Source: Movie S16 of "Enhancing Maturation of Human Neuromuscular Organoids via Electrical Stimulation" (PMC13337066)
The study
The authors grow organoids containing spinal cord neurons and skeletal muscle from human induced pluripotent stem cells, give some of them repeated electrical pulses during growth, and compare their structure and movement with unpaced controls.

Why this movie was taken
It is one of a set of day 75 recordings (control, stable pulses, increasing pulses). This organoid had the stable regime: 0.5 Hz, 10 V, 10 ms pulses for 30 min every other day from day 30 to about day 60. It was filmed about two weeks after training ended; the recording is of spontaneous activity, with no pulses described during it. The line is probably WTC-11 with GFP-tagged titin, but the image is greyscale, apparently transmitted light, with no colour marker. One outer edge is shown, with the organoid set to fill roughly half the frame, in very little medium to limit drift. Original recordings lasted 10 min at about 0.096 s per frame; the timing of this file is not stated. Scale bar 50 µm.

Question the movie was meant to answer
Does the organoid border move without stimulation at this age, and if so how far, how often and in what pattern?

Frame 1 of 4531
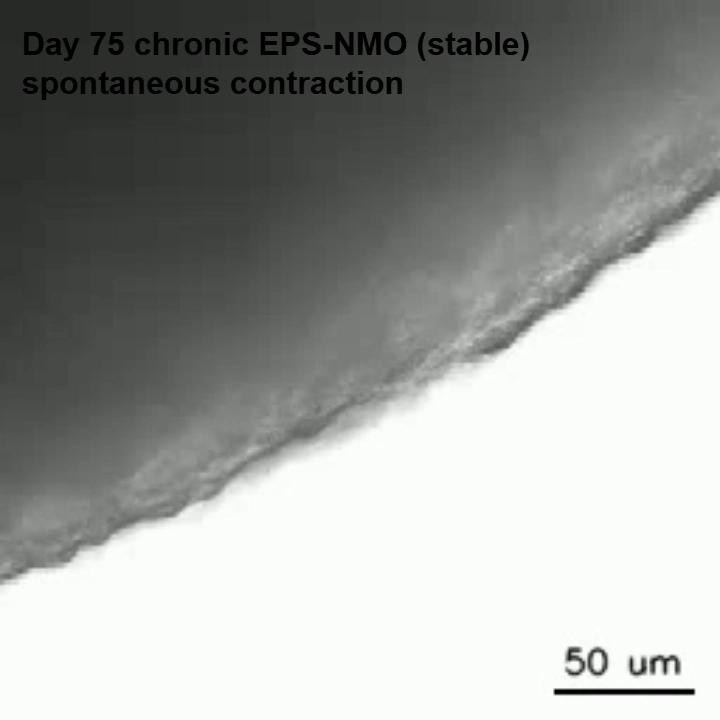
This human neuromuscular organoid holds spinal cord neurons and skeletal muscle grown together from the same stem cells. In related organoids, motor neurons form neuromuscular junctions and release acetylcholine onto muscle fibres. The fibres depolarise, the sarcoplasmic reticulum releases calcium, and myosin pulls on actin so that the sarcomeres shorten, with titin acting as their molecular spring. Spinal interneurons can make the motor neurons fire in bursts, so that fibres contract together. Immature fibres can also twitch without nerve input, so motion alone will not identify the trigger.

The tissue was paced every other day until about two weeks ago and is now unstimulated. The movie therefore asks what activity it generates by itself, using the border as a readout: fibres shortening beneath it should pull it, and elastic tissue should return it.

At this starting point the organoid is compact and its margin continuous. The interior is thick enough to block most light, while the thinner rim shows fine texture and an irregular, gently scalloped outline; the soft fringe outside part of it is probably tissue at another depth. Individual fibres, neurons and junctions cannot be resolved. One frame cannot show whether the muscle is relaxed or contracting, so this border position is simply the reference.

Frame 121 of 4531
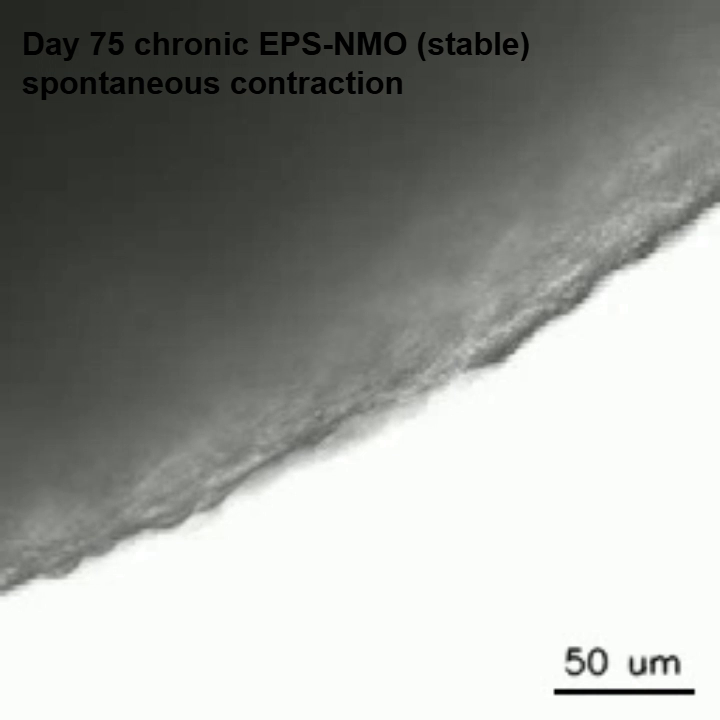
The organoid's border creeps outward by roughly 3-3.5 µm, with no inward pull or recoil. The scallops, the fringe and the texture inside the rim shift by nearly the same amount and almost keep their spacing, so this stretch of tissue moves almost as one piece. Fibres shortening close beneath the edge should instead pucker it locally or change the distance between its landmarks.

The likeliest cause is passive settling or sliding of the whole organoid, which little medium limits but does not abolish. Slow relaxation of muscle deeper in the tissue could also push the margin outward, and this view cannot exclude it. If the original frame rate was kept, the shift took about 12 s, roughly 0.3 µm/s, far slower than a typical skeletal twitch of a fraction of a second. Only in the last second does the lower rim begin to run ahead, by about half a micrometre, which drift alone would not do.

The border never draws back at moments about 0.8 s apart, so a contraction lasting a second or more did not occur here; a faster twitch could still be missed. Later contractions should be measured against this moving baseline rather than the first position.

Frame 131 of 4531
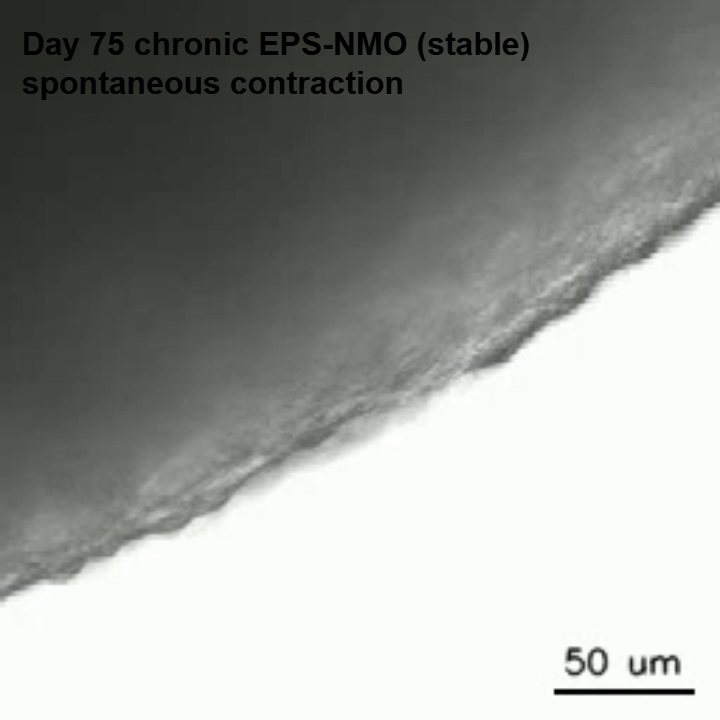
A stretch of the organoid probably contracts here: within about a second or less at the original rate, the lower rim swings outward by 1.5-2 µm and then stays near its new position. Drift would add only about 0.2-0.3 µm in that time. The movement is graded along the border, falling to about half a micrometre toward the upper end, and the lower scallops also shift slightly along the edge. Some spacings therefore change slightly, and streaks within the rim look sharper, so the tissue is deforming or turning as well as moving.

Synchronous shortening of fibres in or behind this region could do this, because nearly incompressible tissue drawn together in one direction must bulge in another. A small tilt of the organoid, caused by contraction elsewhere, would also move one end more and sharpen texture by changing its depth. No recoil appears yet, so a sustained contraction and a passive shift to a new resting position remain possible, and the trigger is unknown.

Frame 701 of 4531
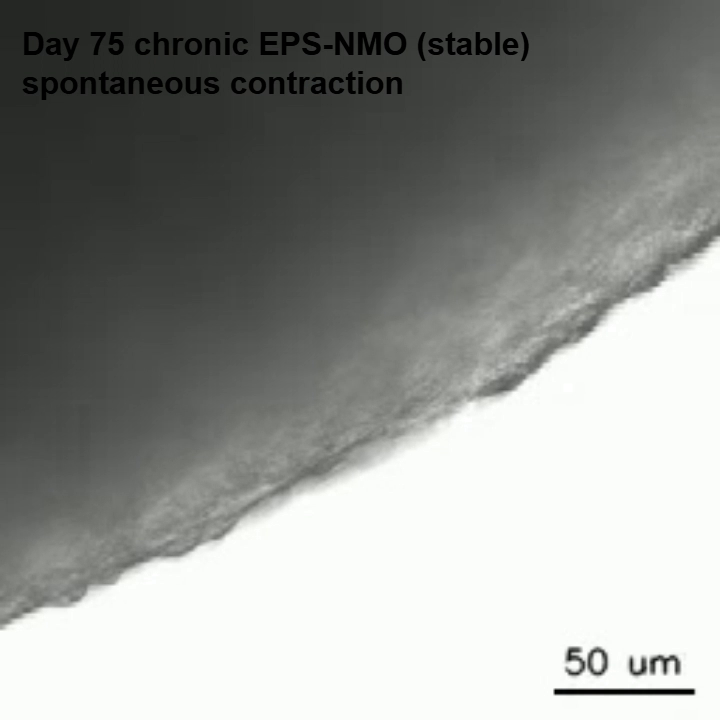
The lower rim first eases back after the jump at frame 131, and then slow displacement of the whole organoid dominates. Over about 3 s at the original rate, the lowest part of the border draws inward by roughly 1 µm while the upper rim keeps advancing, until both stand about 1-1.3 µm ahead of where they were before the jump. The uneven shape is lost, as expected if fibres let go and elastic tissue recovered. This makes a passive slip to a new resting position less likely for that jump, although an organoid rocking back would look similar.

After that the border advances about 8-9 µm in some 54 s, roughly 0.16 µm/s, already slower than at the start. No further inward pull appears at moments under a second apart. So steady a one-way movement fits settling or sliding in the thin medium better than repeated muscle shortening, which should pull and release.

The folds and streaks midway along the rim have also softened, but a change of depth would do that as readily as relaxing fibres. The muscle near this border is therefore largely quiet for almost a minute, apart from any twitch too brief or small to move the edge.

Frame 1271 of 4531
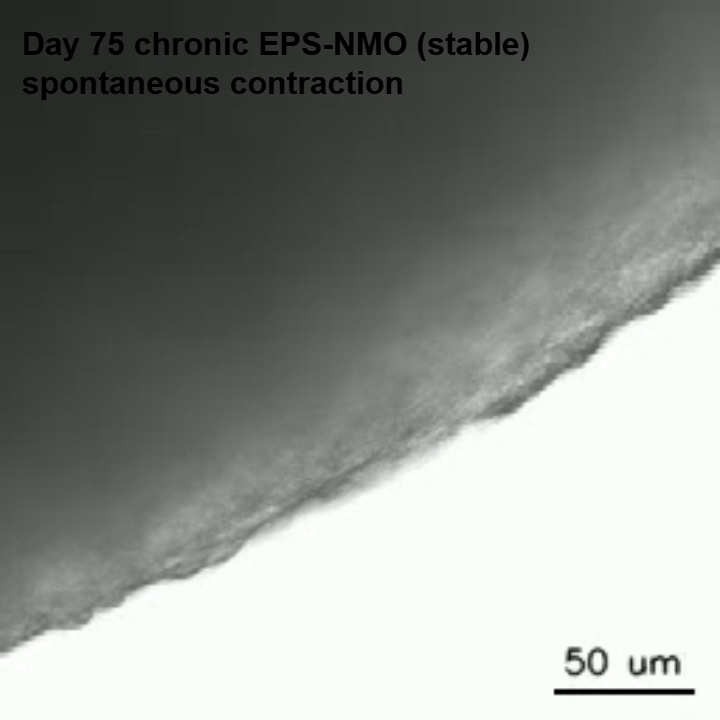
The organoid shows no contraction over this interval. Its border is still being carried outward, by about 8 µm, without reversing. At the original frame rate that is about 0.14 µm/s, slightly slower than before, as expected if the tissue is settling into a resting position. The upper and lower rim now advance by similar distances. The main scallops and fibrous streaks keep their shape and approximate spacing, which argues against sustained shortening or contracture of muscle near the edge.

A slow change in muscle tone deeper in the tissue remains possible, but it would have to push this whole stretch of rim equally. The border never pulls back by more than about 0.2 µm at moments under a second apart, so any contraction lasting a second would have to be very weak. The fibres are probably resting; single fast twitches could still be missed. The quick uneven jump near frame 131 therefore remains the only candidate for muscle activity so far, and no repeating rhythm is established.

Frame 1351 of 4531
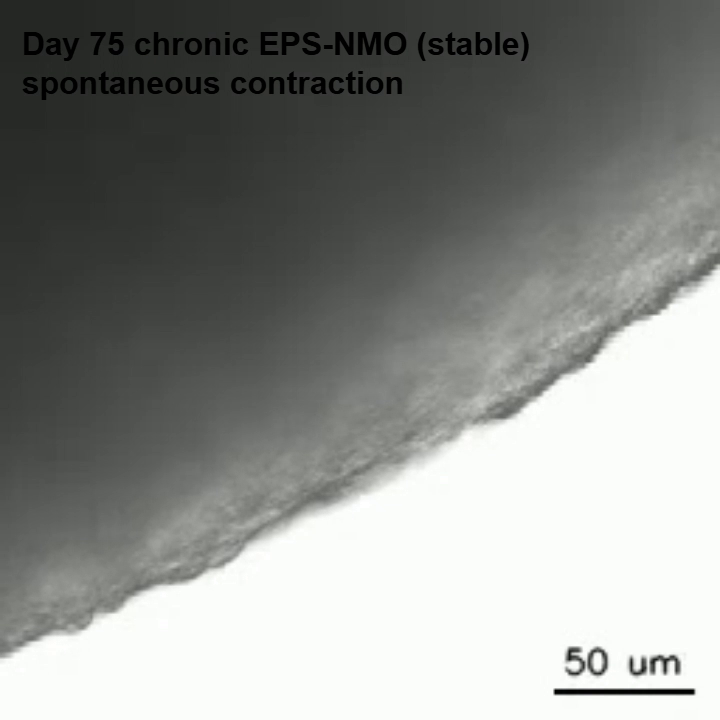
The organoid again shows no clear contraction. Its border advances only about 1-2 µm over roughly 8 s at the original frame rate, which matches the slow drift seen before. No sampled moment shows an inward pull followed by recoil, and the upper rim, middle notch and lower scallops keep their approximate spacing, so the muscle near the edge is not holding a lasting shortening.

The subtle difference is at the lower rim, where the scallops become more rounded and the folds just inside them crisper while the margin barely moves. Slight tilting or settling of the tissue into a different depth would explain this most simply. A small change in tension in fibres behind the rim could also reshape these folds, but the displacement is too small to separate the two.

Samples are now just over a second apart, which makes a contraction held for several seconds unlikely here, although single twitches could still be missed.

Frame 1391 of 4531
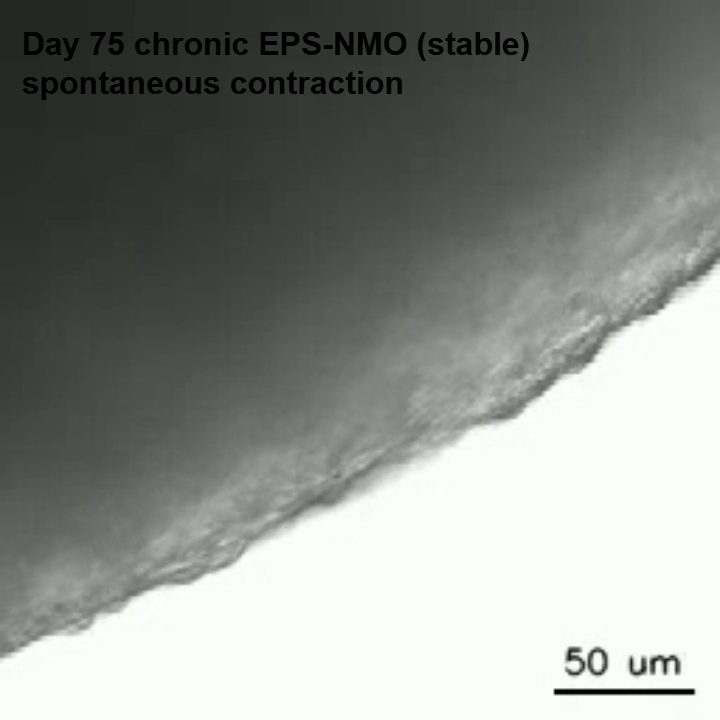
The organoid contracts here. Within about 0.8 s at the original rate the whole visible border, not just the lower rim, is pulled inward by 2.5-3.7 µm and slightly along its own edge, reversing the outward drift. Over the next 2-2.5 s it is released and overshoots its starting line by about 2 µm, then draws in again by about 1 µm. Fibres shortening and letting go, with elastic tissue returning the margin, would produce this; settling could not.

The tissue also deforms. While the ends of the border are held in, a lobe in the middle of the rim bulges outward by about 2 µm, folds beneath the lower scallops sharpen, and a cleft opens behind the middle of the rim. A bump to the dish would move everything together, so unequal tension is the better explanation: fibres probably shorten in or behind parts of the rim and squeeze nearly incompressible tissue into the slacker part. Some of the sharpening may come from the rim being pulled to another depth.

Because the pull spans the whole visible edge, many fibres deeper in the organoid probably acted together, which is what a burst from motor neurons would produce, but muscle cells exciting one another could do the same. The second inward pull shows that this is more than one twitch.

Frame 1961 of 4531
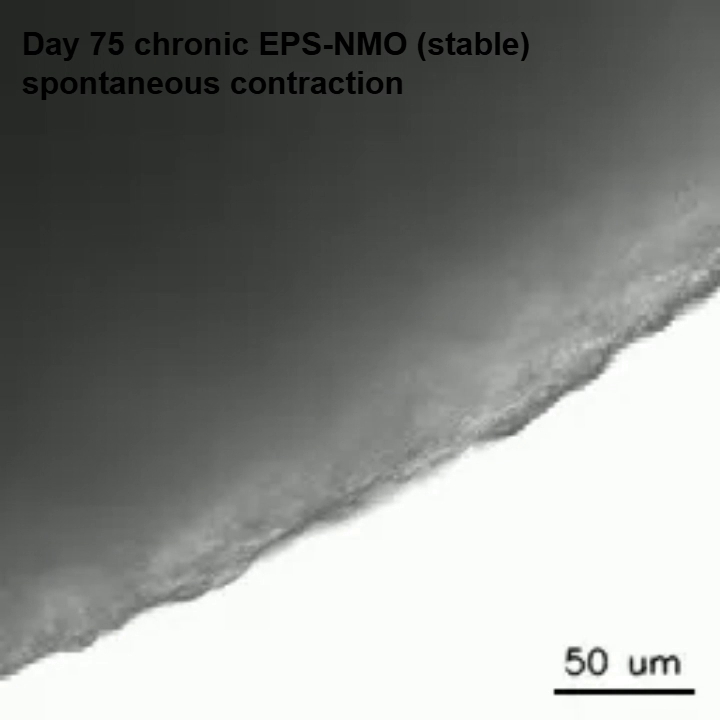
The organoid keeps contracting before it falls quiet. For about 8 s after frame 1391, at the original rate, the border swings out and in by 1-2.5 µm again and again, largest at the lower and middle rim. The swings then weaken, and the last reach about half to one micrometre until roughly 17 s after the interval begins. Muscle is being tensed and released repeatedly in one train that includes the first large pull, and the train fades over about 19 s in all.

The border alternates between outward and inward at views 0.8 s apart, so the pulls recur at least every 1.5 s or so and may be faster. A spinal network firing in repeated bursts would give such a train; fibres with unstable membranes firing by themselves could too. The fading could reflect falling nerve drive, muscle fatigue or incomplete calcium reuptake, and nothing here separates these.

Once the swings stop, the folds under the lower scallops and the cleft behind the middle of the rim soften and the border drifts outward again at about 0.11 µm/s for some 40 s without any inward pull. The train therefore left no lasting shortening, as expected if calcium returns to the sarcoplasmic reticulum and elastic tissue recovers.

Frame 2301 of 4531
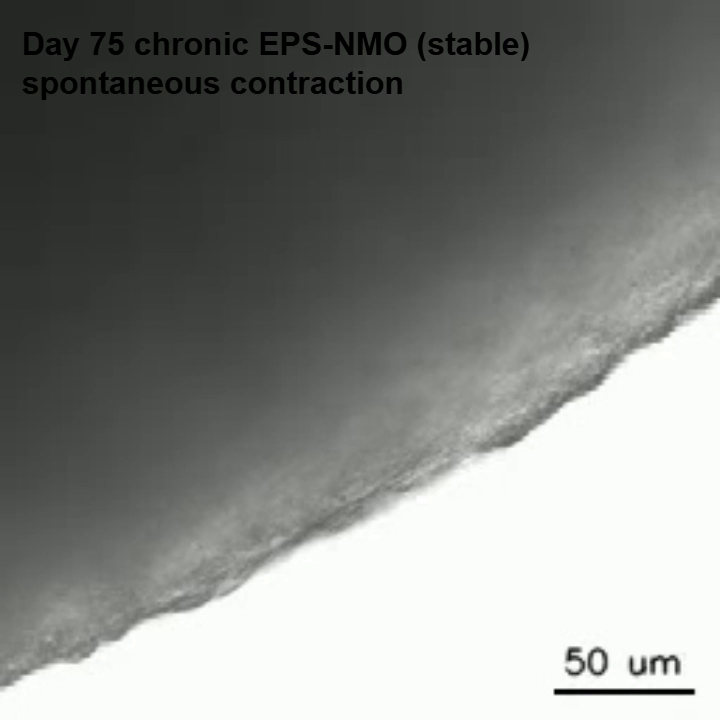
The organoid stays in its quiet, drifting state, with no contraction. Its border moves about 3 µm outward over roughly 33 s at the original rate, and up to 1 µm along its own edge toward the lower end. The upper rim, middle notch and lower scallops travel together and never reverse. At about 0.1 µm/s this is close to the previous pace, so passive sliding or settling remains the simplest cause.

Fine folds inside the rim sharpen, soften and sharpen again without any matching pull on the margin. Small changes in tissue depth, or video compression, explain this better than fibres tensing, so I gave fold texture too much weight as evidence of tension at frame 1351. Movement of the border itself is the reliable sign, as in the train that began before frame 1391.

At moments under a second apart the edge shows no pull and release, so the muscle behind it is resting rather than active between views. Activity therefore comes as a train of contractions separated by long rest, already more than a minute since the last one faded.

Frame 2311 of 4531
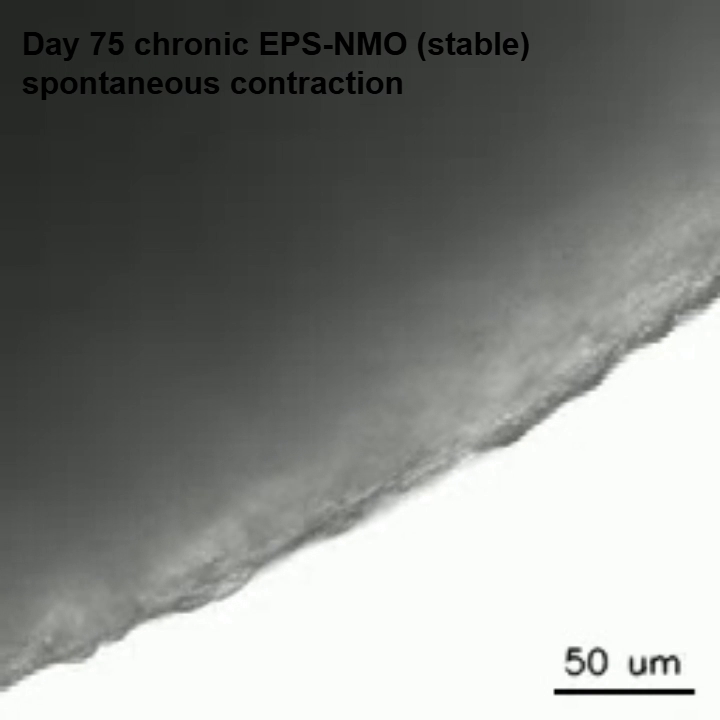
The organoid may be starting a small, local contraction here. In about a second at the original rate, the middle and lower rim push outward by roughly 0.3-0.8 µm, while the upper end is drawn inward by about half a micrometre. The previous drift would carry the border only about 0.1 µm in that time, and would carry neighbouring parts together, so the tissue is deforming.

Just behind the lower lobe the folds rearrange: a dark crease strengthens, and fine texture deeper in the rim softens. Fibres shortening near the upper end, or deeper behind the rim, could squeeze nearly incompressible tissue toward the lower patch and buckle its surface. This resembles the uneven jump at frame 131, but is smaller.

The evidence is much weaker than at frame 1391, because the whole border has not been pulled in and no recoil is visible yet. A slight roll that brings another depth into focus, perhaps driven by deeper muscle, or a video compression refresh, could explain part of the change, and the trigger remains unknown.

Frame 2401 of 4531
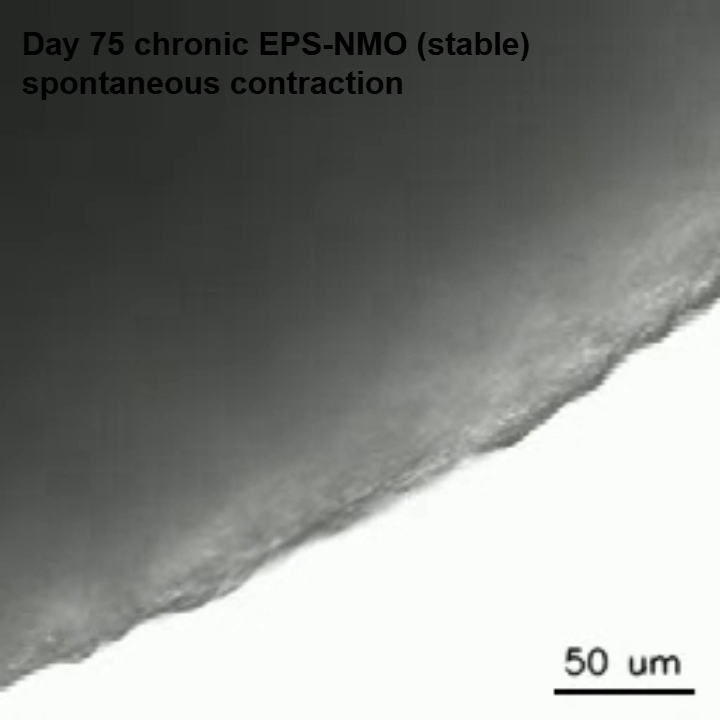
The organoid contracts a second time, soon after the small deformation at frame 2311. Within a second the lower rim is pulled inward by about 2.5 µm, and the pull spreads up the border over the next second, reaching 2-4 µm along most of the edge by about 2.5 s. The margin then stays partly drawn in and is let go about 5 s after the interval begins. A second, weaker pull of about 1 µm follows and releases within some 2 s.

This is slower and more sustained than the first pull of the train before frame 1391, as expected if fibres are held tensed by repeated firing rather than by one impulse. The lower rim moves before the upper, so the active fibres probably lie nearer the lower part, or that part is freer to move. The uneven bulge at frame 2311 was therefore probably the first sign of this episode.

By the end the border is back within about 0.2 µm of its position before the episode, and the looped folds in the lower lobe merge into a smoother band. Elastic tissue has recovered, but the 9 s or so of drift that should have accumulated is missing, so a little tension may remain. The onset comes about 92 s after the previous one at the original rate. The shortening again needs no stimulus, and whether nerve or muscle starts it stays unknown.

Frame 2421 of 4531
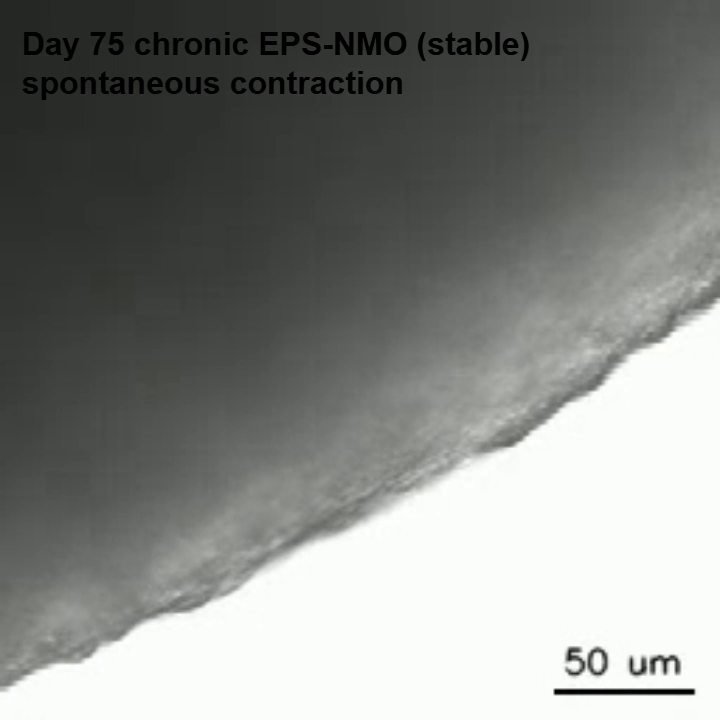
The organoid is quiet here. Over roughly 2 s at the original rate, the upper rim, middle notch and lower scallops hold their positions to within about half a micrometre, and slow drift accounts for about 0.2 µm of that. The lower lobe neither rounds out again nor flattens further, so the fibres that pulled the border in before frame 2401 are no longer shortening. That fits fibres that have let go and elastic tissue close to rest; the small outward creep, slightly faster than drift, may be the last of the recovery.

The folds just inside the lower rim change slightly in sharpness without moving the margin, which is no more than compression flicker and not a sign of tension. A contraction of the size seen in either earlier episode lasted seconds and should have shown. A single faster twitch could still be missed. The pause is too short to show that this second train has ended, since pulls within it have come several seconds apart.

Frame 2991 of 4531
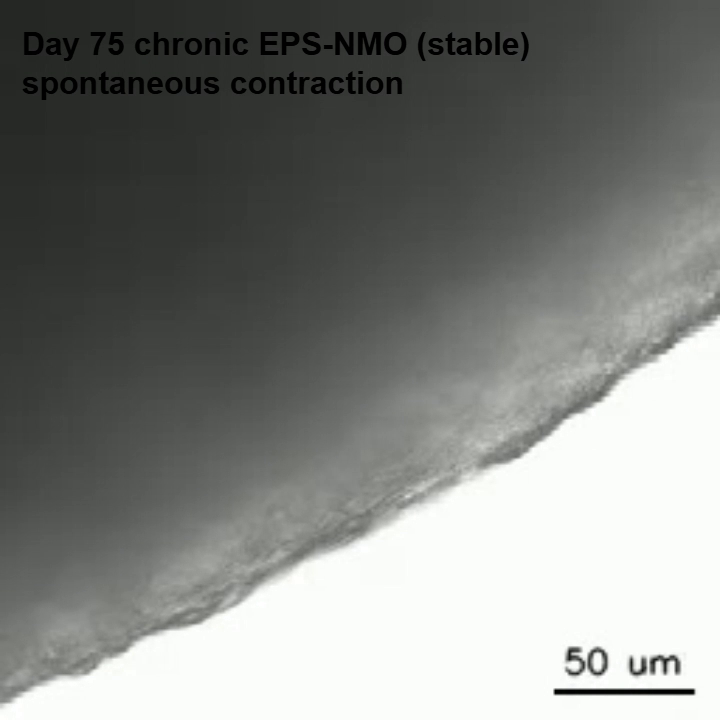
The organoid is mostly quiet, with two weak contractions on a slowing drift. About 1 s into the interval, at the original rate, the border dips inward by about half a micrometre and recovers within a second, probably the tail of the train that began after frame 2311. About 27 s in, the whole visible edge is pulled in by roughly 1 µm, shifts about as far along itself, and is released over the next 1.5 s. All parts move together and come back, so fibres deeper in the organoid probably shortened briefly and elastic tissue returned the rim, though a slight nudge to the dish could look the same at this size.

Otherwise the border advances about 5 µm in roughly 55 s, near 0.09 µm/s, about half the pace seen before frame 701. The upper rim and lower scallops travel almost the same distance. Steady deceleration fits tissue settling toward rest against viscous drag in thin medium, though a slow, uniform fall in deep muscle tone cannot be excluded.

Looped folds reappear inside the lower rim without a clear new bulge of the margin, so their merging at frame 2401 says little about relaxation. A single weak pull, without a train, shows that not every contraction recruits the repeated activity seen twice before.

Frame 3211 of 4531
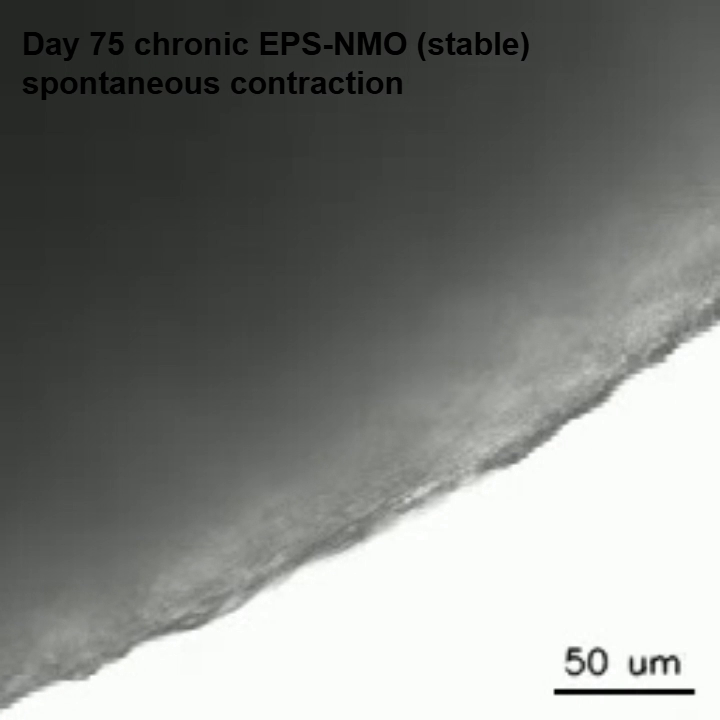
The organoid shows no contraction in this interval and keeps drifting slowly. The border advances roughly 1.5 µm outward in about 21 s at the original rate, near 0.07 µm/s, and about 1 µm along its own edge toward the lower end, without any reversal. The drift has therefore slowed a little further since frame 2991, as expected if settling is nearing completion.

The upper rim, middle notch and lower scallops travel together to within a few tenths of a micrometre, so this stretch of tissue moves as one piece and nothing near the edge is tensing unevenly. A small step in the outline of the uppermost rim becomes more distinct over several seconds, too slowly for a twitch and without extra movement of the tissue there. Slow rolling that brings tissue from another depth into the outline is the simplest cause.

The border stays smooth at moments under a second apart, so the muscle has been at rest since the weak pull some 27 s after frame 2421, apart from any twitch too fast or small to shift the rim.

